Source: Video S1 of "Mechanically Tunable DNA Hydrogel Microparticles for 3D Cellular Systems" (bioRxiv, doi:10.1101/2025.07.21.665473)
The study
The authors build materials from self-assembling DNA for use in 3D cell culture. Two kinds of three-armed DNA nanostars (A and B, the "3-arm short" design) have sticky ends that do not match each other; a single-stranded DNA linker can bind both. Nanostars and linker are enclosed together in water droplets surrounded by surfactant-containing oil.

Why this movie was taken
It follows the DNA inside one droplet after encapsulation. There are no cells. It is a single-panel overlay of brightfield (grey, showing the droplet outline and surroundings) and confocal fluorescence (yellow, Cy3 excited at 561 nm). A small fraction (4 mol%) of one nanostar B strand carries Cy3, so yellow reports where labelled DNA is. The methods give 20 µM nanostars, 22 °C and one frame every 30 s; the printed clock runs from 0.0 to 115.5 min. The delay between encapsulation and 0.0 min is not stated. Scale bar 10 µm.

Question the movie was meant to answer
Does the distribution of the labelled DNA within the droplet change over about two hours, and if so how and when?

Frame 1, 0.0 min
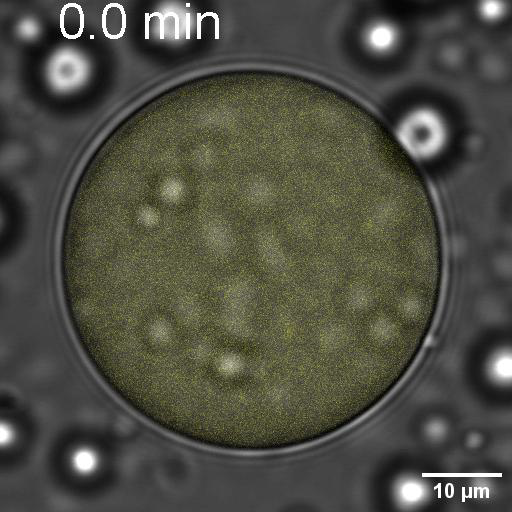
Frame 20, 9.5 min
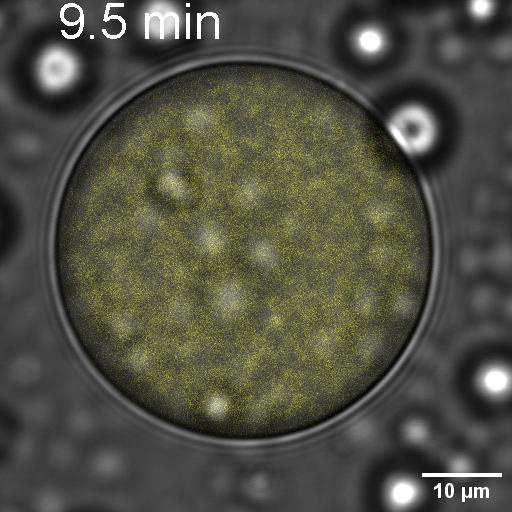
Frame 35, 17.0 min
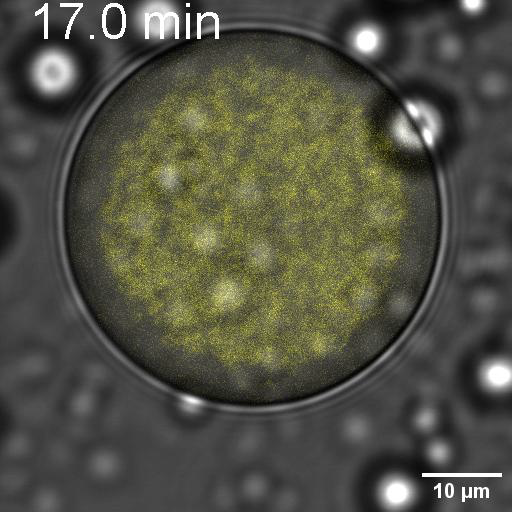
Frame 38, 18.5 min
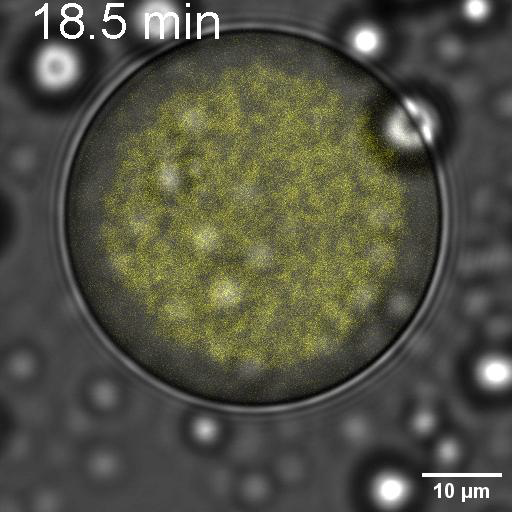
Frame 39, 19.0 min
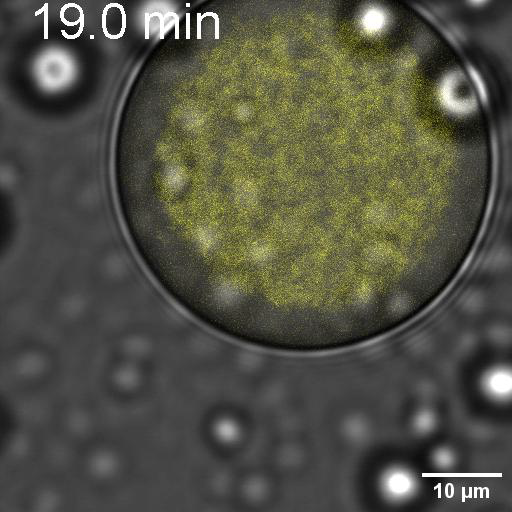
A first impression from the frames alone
The whole contraction is close to one exponential starting from the droplet's own width. The noted widths (41.5, 37.7, 34.5, 30.5, 27.75, 26, 24.5, 23.5 and 23 µm at 9.5, 17, 25.5, 40, 57.5, 72, 85, 104 and 115.5 min) lie within about 0.5 µm of 21.5 + 25.5·exp(-t/40 min), which gives the droplet's 47 µm at 0 min. This is my arithmetic on approximate widths. A logarithmic law also describes about 17-85 min, but the late points fall off it. Inference: a single relaxation time toward a finite elastic balance would explain the slowing, so progressive stiffening or crowding, as proposed in the notes, may not be needed. The body may also not be fully arrested at the end.

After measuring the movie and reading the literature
DNA gel shrinkage is only roughly one exponential
In the one droplet filmed, the DNA network stays at the wall for about five minutes and then shrinks to just under half the droplet's width, following a single exponential only roughly, and whether it keeps shrinking after two hours cannot be told.

Not tested, because the material does not exist: other droplets, 3D volume, times after 115.5 min and droplet-size dependence. Everything below concerns 1 droplet in 1 optical section.

The claim was that the DNA body contracts along one exponential starting from the droplet's own width, so that a single elastic relaxation suffices. The widths read by eye hold up: about 38 µm at 17 min, 30.3 at 40 and 22.4 at the end, inside a droplet that shrinks 1.5%. The formula follows the trend but errs in order: +0.34 µm at 9.5-14 min and -0.60 µm at 30-40 min. A free exponential leaves 0.25 µm; curves with a spread of times leave about 0.17.

Stage jumps might cause this, so I fitted stretches between the large ones. From 19.5 to 42.5 min the time constant is 26 min (21-33); from 43 to 85.5 min it is 62 (49-82). Among 200 simulated true exponentials with 0.3-µm steps at the jumps, none matched both misfit measures; with 0.5-µm steps, 2% did, though 15% matched the stretch exponent alone.

The start is also wrong. At 4 min the rim is as bright as at first, and at 5 min 3% dimmer, where an exponential from zero predicts 20%. Network texture grows equally in core and rim meanwhile. The 47 µm at time zero is a coincidence of the fit.

Evidence against a stronger claim: training on the first hour, every model with a floor misses the end, not just the exponential; the last 8 min are flat; if the floor is 21.4 µm the local time constant rises and then falls; a fixed-modulus diffusion curve fits almost as well. Sphere-equivalent signal drops to 0.57 while the body drifts off-centre, so late widths may be biased. Seen, then: a lag and a systematic misfit. Untested: stiffening, ageing, bond lifetimes and the end point. The paper's modulus with an assumed mesh suggests plain drainage is far too fast; that is inference.

The paper already plots the core behaviour. Figure S3B (n = 3) shows a flat start, a slowing fall and a slight final slope; the text calls the end a plateau. Fig S2 shows release after 1-3 days and gives no end width. The nearest paper, PMC13327248, is the published version and adds no kinetic law in the passages read. Only the fit comparison is left, and it is modest. Stretched relaxation is known in DNA-nanostar gels. Deciding tests: z-stacks to 6 h, where extrapolations differ by about 2.5-4 µm, and several droplet sizes.

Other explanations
1) Single relaxation to a fixed elastic balance (first reader). For: rms 0.25 µm over a 19-µm change; local time constants stay within 27-44 min for a 21.4-µm floor. Against: the lag, structured residuals, the 26-against-62-min contrast. 0.15.
2) Single exponential after a lag: algebraically the same post-onset curve, same misfit (rms 0.248). 0.05.
3) Diffusion-limited drainage with fixed modulus (Tanaka-Fillmore): rms 0.178, nearly as good as stretched, so non-exponential shape does not prove ageing. Against: implied diffusivity about 5e-15 m²/s; E' about 600 Pa with an assumed 10-nm mesh gives about 6e-11 (my estimate, mature gel, not the forming one). 0.1. Size dependence would decide; not available.
4) Section or sinking drift: the body moves to 4 µm off-centre, the edge blurs from 1.3 to 2.0 µm, sphere mass falls. Cannot explain the early lag; could explain the late part, including the 43-85.5 min tau if the drift is gradual. 0.25 as a main contributor to the late misfit.
5) Droplet shrinkage: excluded, 1.5%.

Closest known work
PMC13327248 (opened; nearest: published version of the source): same movie and plateau sentence; adds particle/droplet size at 72 h and 30 µM in Methods; no kinetic law in passages read. What is left beyond it: the fit comparison and the measured 5-min lag, in one droplet.
PMC8641940 (opened): DNA-nanostar gels, stretched-exponential density-fluctuation decay; not body shrinkage.
PMC11095449 (opened): stretched stress relaxation in multivalent reversible gels; stress, not contraction.
PMC7875975 (opened): network phase separation limited by mechanical relaxation, pore size ~ t^1/2; pores, not whole-body width.
PMC10355138, PMC7912653 (openings only): colloidal-gel syneresis; DNA gel-bead swelling and shrinking.

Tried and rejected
Fixed, free and lagged exponentials, log and pure power laws; exponential in area and volume. Erf widths before 7 min (ill-defined) and segment fits for 9.5-18.5 and 19.5-26.5 min (unconstrained or method-dependent). Frame 39 excluded (blurred by motion). My own earlier argument from the 60-min forecast is withdrawn: all floor models fail it. Stretched, bi-exponential and power+floor cannot be told apart; floor 16.9-19.7 (stretched) or 10-17.6 µm (power+floor).

